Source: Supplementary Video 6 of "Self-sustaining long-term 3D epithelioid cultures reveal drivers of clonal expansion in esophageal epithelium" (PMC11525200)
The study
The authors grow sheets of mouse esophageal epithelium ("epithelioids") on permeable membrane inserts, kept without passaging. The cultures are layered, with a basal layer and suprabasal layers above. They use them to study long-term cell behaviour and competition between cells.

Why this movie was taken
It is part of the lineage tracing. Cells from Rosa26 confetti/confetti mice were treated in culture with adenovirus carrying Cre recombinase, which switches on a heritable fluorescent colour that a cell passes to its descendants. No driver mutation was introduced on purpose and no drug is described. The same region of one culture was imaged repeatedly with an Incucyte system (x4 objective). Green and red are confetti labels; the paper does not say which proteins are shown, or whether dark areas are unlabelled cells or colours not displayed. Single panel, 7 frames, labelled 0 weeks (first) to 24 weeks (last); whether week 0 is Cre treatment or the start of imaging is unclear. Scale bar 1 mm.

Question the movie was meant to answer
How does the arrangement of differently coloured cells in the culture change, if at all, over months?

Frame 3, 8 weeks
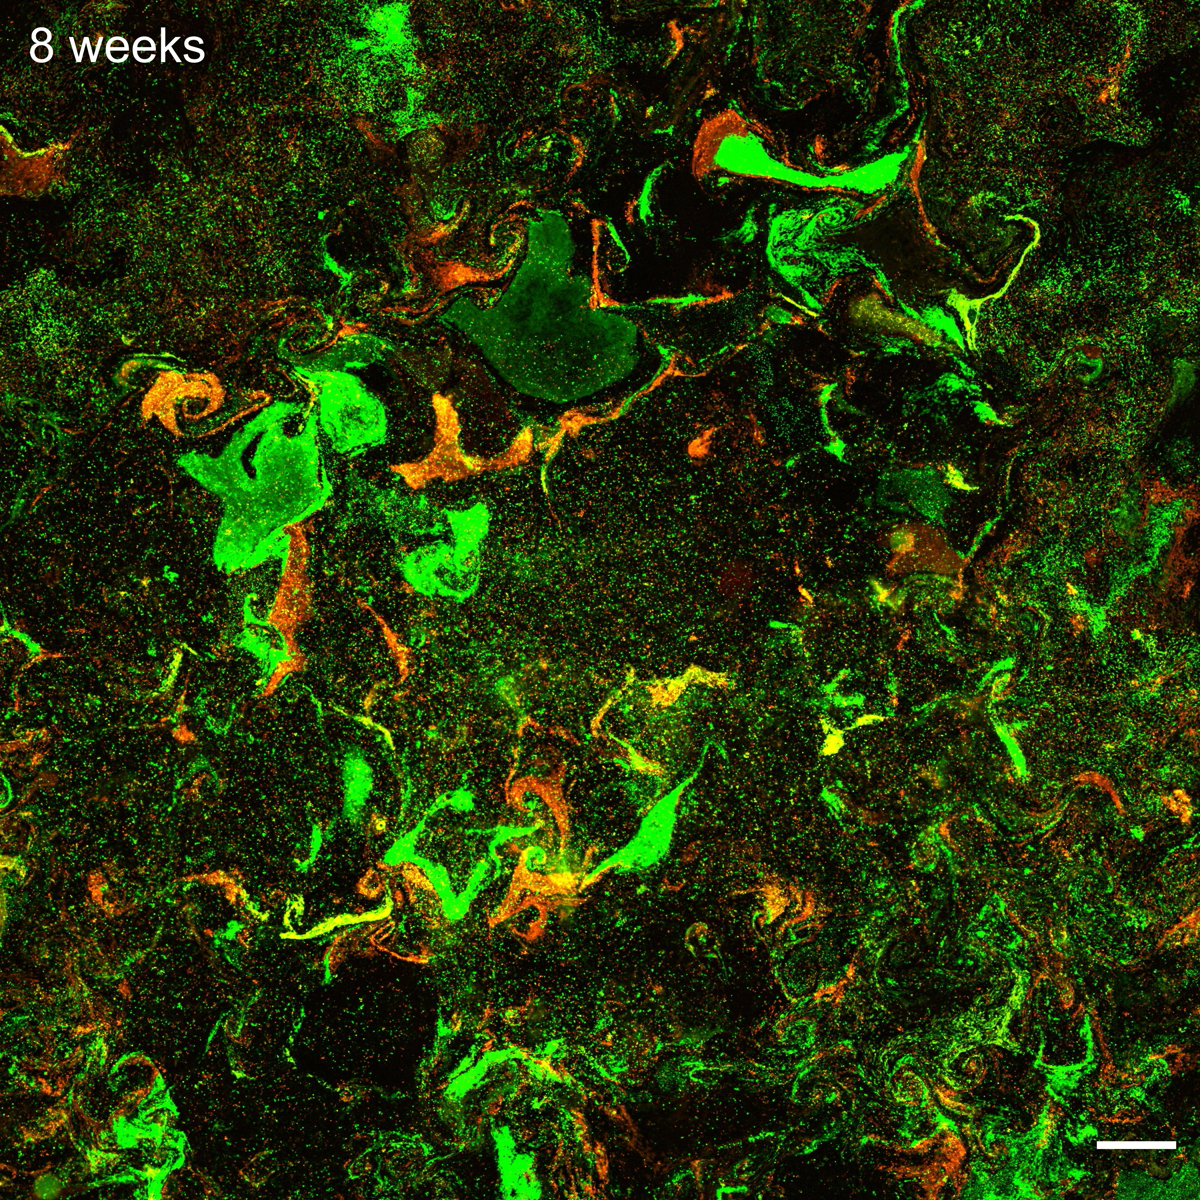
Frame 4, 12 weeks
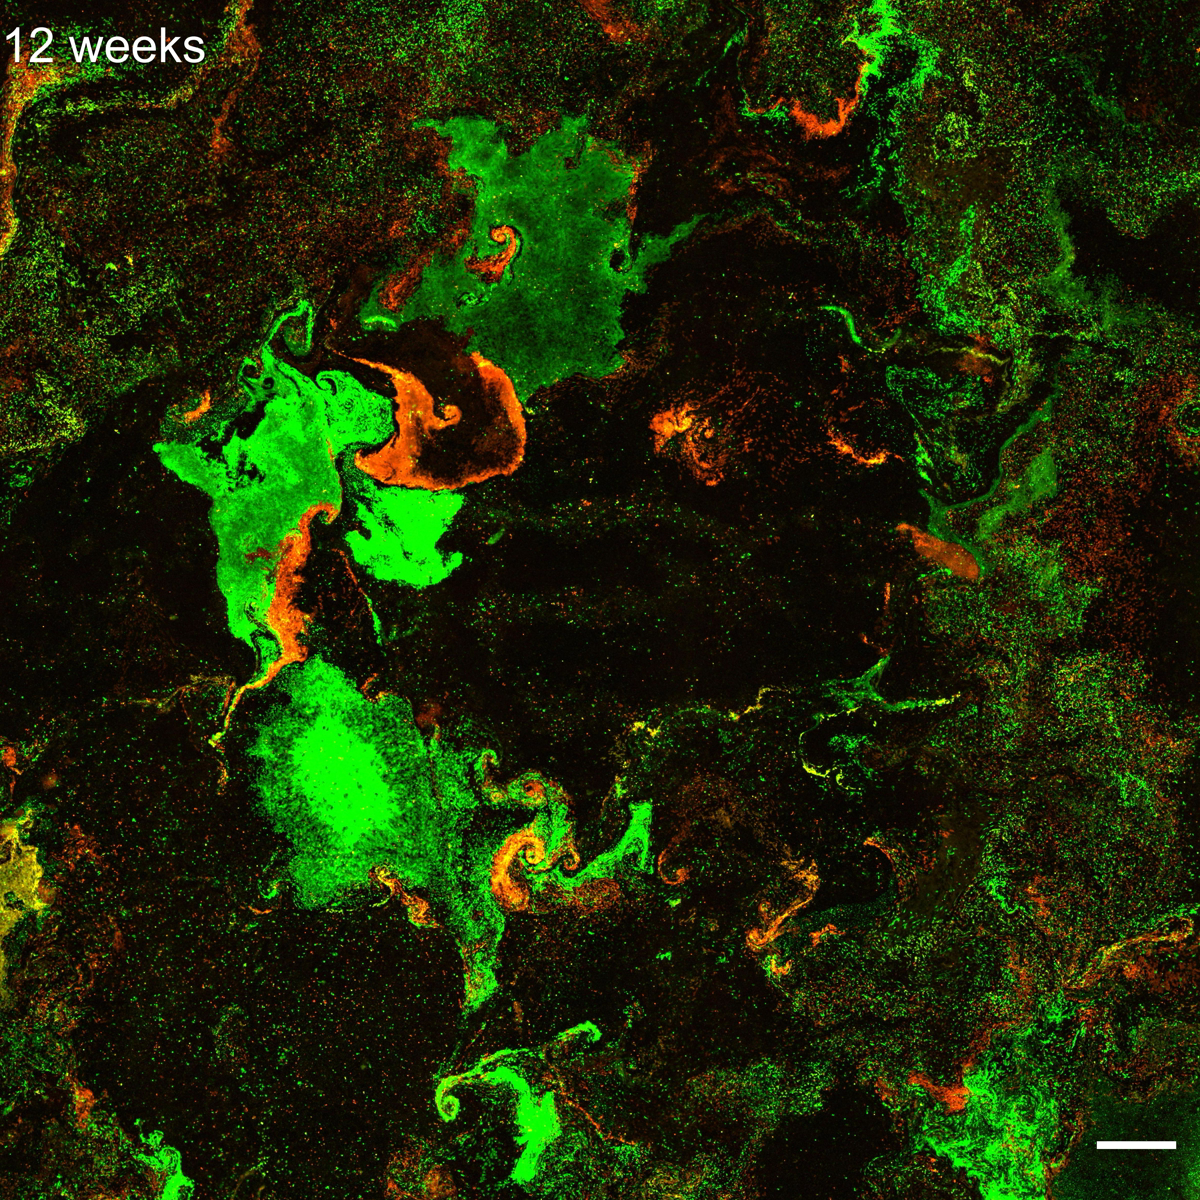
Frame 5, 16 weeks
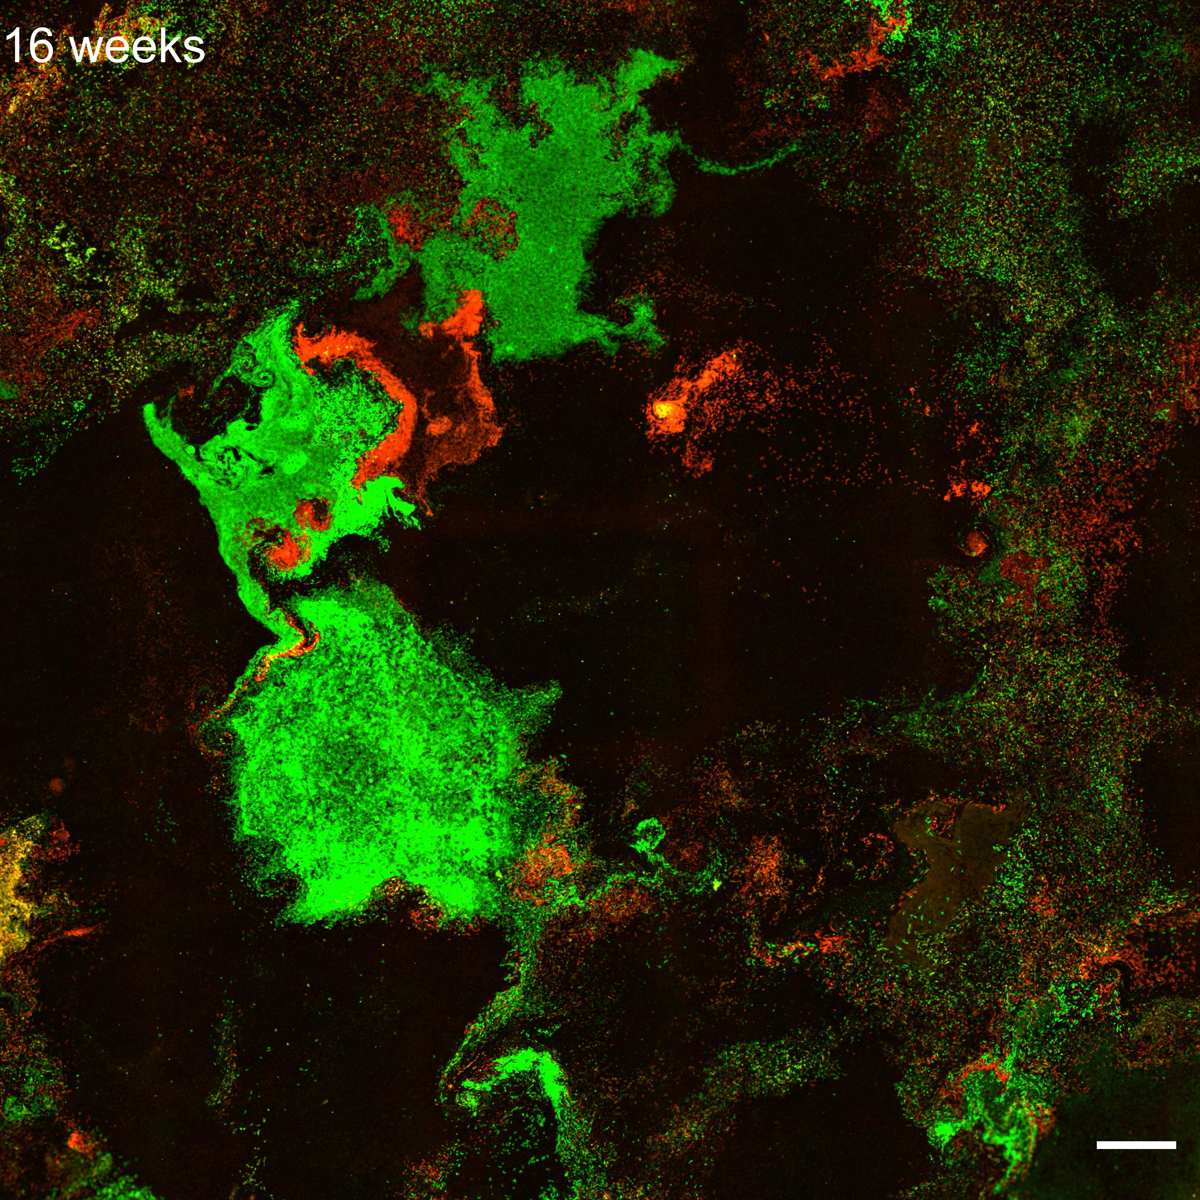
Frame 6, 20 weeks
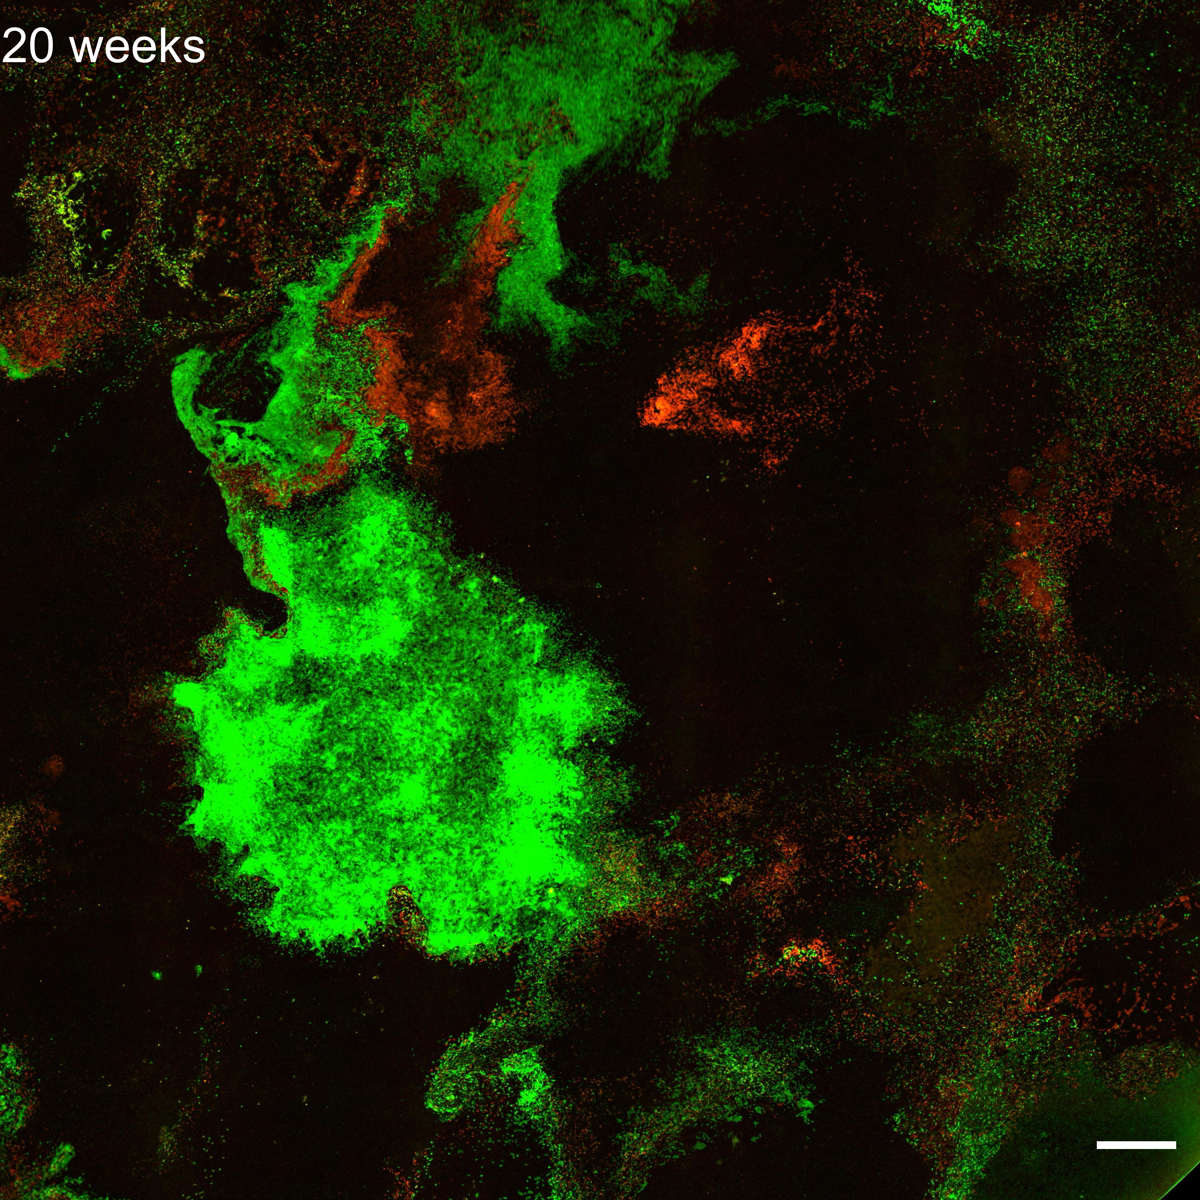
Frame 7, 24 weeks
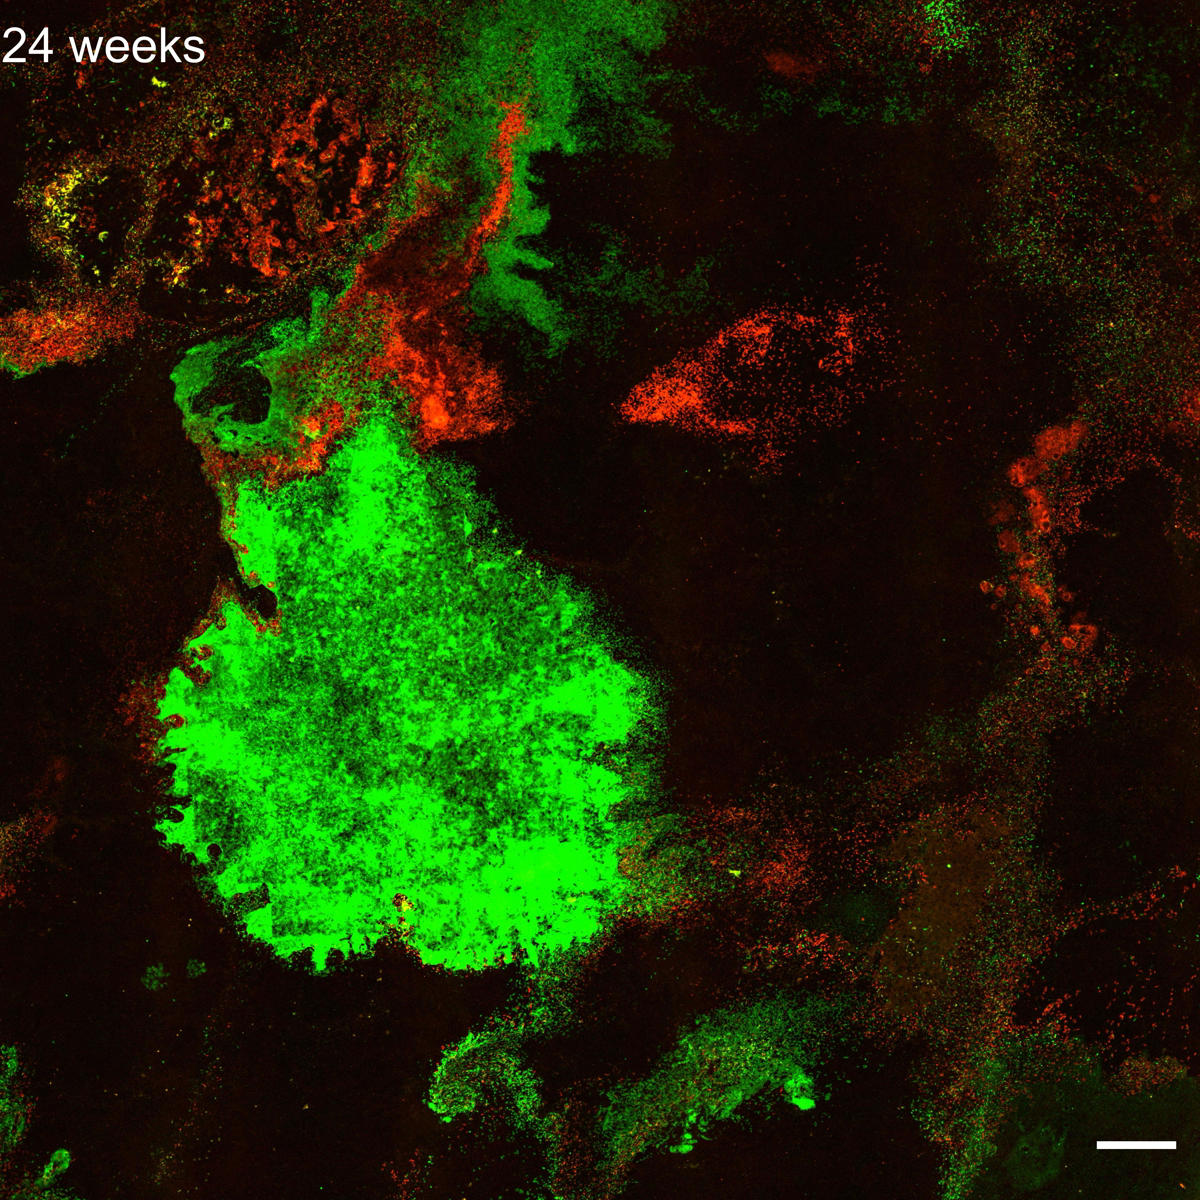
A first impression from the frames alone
Interior inverts from a dense core to a sparse centre, then resolves into bright sectors and lobes at the rim. Seen: the core is densest at 12 weeks, the centre is thinner and grainier by 16, and by 20 and 24 weeks bright blocks lie towards the margins, several reaching the edge as lobes, with a granular centre between them. Inference: possibilities are subclones within one label competing a second time, unlabelled cells intermixed in the middle, thicker layers or denser basal cells near the front, or changing reporter level. Rim-biased brightness would suggest proliferation concentrated at the front, or faster differentiation in the older centre. The notes mention denser areas but not this radial reorganisation.

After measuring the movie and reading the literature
Dimmer centre of growing patch: possibly imaging artefact
As one green cell patch grew, its bright middle became slightly dimmer than much of the zone just inside its margin, but some bright areas end at straight right-angled lines that cells are unlikely to make, so image processing may account for part of the pattern and brightness here cannot be read as biology at the edge.

What matters most first: whether the dim centre is biology cannot be settled from these files, because raw tiles, depth and nuclear channels are missing, and the artefact explanation I favour failed most of its own tests.

The observation holds in part, for one territory in one culture. At 12 weeks the core is saturated (mean 251, against 147 in the surrounding ring; 0 of 12 ring sectors brighter than the core). At 16, 20 and 24 weeks the order reverses: core 167, 160, 162 against ring 185, 186, 186, with 9, 10 and 10 of 12 sectors brighter. The contrast is only 11-16%. The centre is not sparse: at most 1.2% of its innermost pixels are dark. The very margin is the dimmest band, so the bright zone lies inside the rim.

The reading as subclones or front-biased growth is not supported. Brightness does not measure division, and patch layout barely persists between frames (r 0.25 and 0.31; best rotated controls 0.20 and 0.24). Five boundaries inside the patch at 20 and 24 weeks are straight and axis-aligned; two, both at 24 weeks, are sharp, falling or rising by about 120 grey levels over 4-5 pixels, and three are graded. They begin at corners of a hole or notch, and one moves with its hole. Video 7 contains a dark rectangle at 15 weeks that is much softer one frame later. Cells are unlikely to draw such shapes. A background filter with a square window could, by dimming areas wider than its window and sparing narrow lobes.

That cause is inferred. In simulation it clearly beat a rotated window in 1 of 4 frames (0.27 against -0.03), no better than the outline alone (0.28), and failed at 16 and 20 weeks. There was no excess of axis-aligned edges in any of 9 frames; a textured simulation was negative; edge alignment was weak in 1 of 3 frames. Simple stitching seams do not fit. No straight edge was seen at 16 weeks, when the inversion is already present. Real variation in thickness or density therefore remains a strong rival (0.35 against 0.45).

A similar dim interior appears by eye in 1 of 4 movies viewed (Video 7), without a clean inversion.

The paper prints these frames (Fig. 5g) and Video 7 (Extended Data Fig. 4d), and analyses area, number and mutations, not internal brightness. The nearest paper opened, on Hras skin clones, shows an edge/inner fate split that this movie cannot test. Low interest.

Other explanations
(a) Real spatial variation in layer number, shed sheets or basal density, about 0.35. For: stratified cultures in widefield sum all layers; the week-12 core and many patches are soft-edged; the inversion precedes any straight edge seen. Against: no z or nuclear channel; the paper's overall basal density and KI67 do not change significantly from 4 to 12 months, but are not mapped by position. (b) Proliferation at the front or older differentiated centre, about 0.08. For: edge/inner fate split in Hras clones. Against: brightness is not division, and the outermost fifth is dimmest. (c) Subclones with different reporter level, about 0.07. For: homozygous confetti; Video 7 has two adjoining green areas of different brightness. Against: bright-patch layout barely persists over 4 weeks. (d) Focus, about 0.05: Video 7 week 5 is defocused, but fine grain is kept across the centre here. Unlabelled cells replacing the centre: disfavoured by <=1.2% dark pixels. Tests needed for a-c (confocal stacks, EdU, markers, sequencing) cannot be run.

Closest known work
Nearest opened: PMC7817173, Hras G12V clones in mouse skin with renewing edge and differentiating inner cells and an enlarging core; wild-type areas were also tested (result values not read). Same: edge/inner difference in a growing clone. Different: oncogenic, in vivo, scored by division fate rather than brightness. Also opened: PMC8510697, crowding feedback in mutant clone models and a statement that clone-edge cells stay biased to proliferation; no brightness map. Not opened, search listing only: PMC11573201 (growth differences among esophageal clones), PMC11990085 (grid shading in stitched tiles). Left as new: only an uncalibrated brightness pattern in one territory.

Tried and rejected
Tile-seam detection: nothing consistent beyond text and scale bar; the background stripes (bright at ~155 and ~420) do not coincide with the edges at x~271-291, so a simple seam does not explain them. Threshold-mask opening test: no consistent effect, confounded by the fuzzy margin. Orientation statistics: negative in 9 of 9 frames. Textured simulation: negative. Smooth simulation: mixed, 1 of 4 frames. Edge alignment: weak in 1 of 3 main frames, mostly negative scores; Video 7 output was truncated. Fixed subclone sectors: disfavoured by weak persistence. Plain distance to edge does not predict brightness (r=0.06, 0.06, -0.02 at weeks 16, 20, 24).

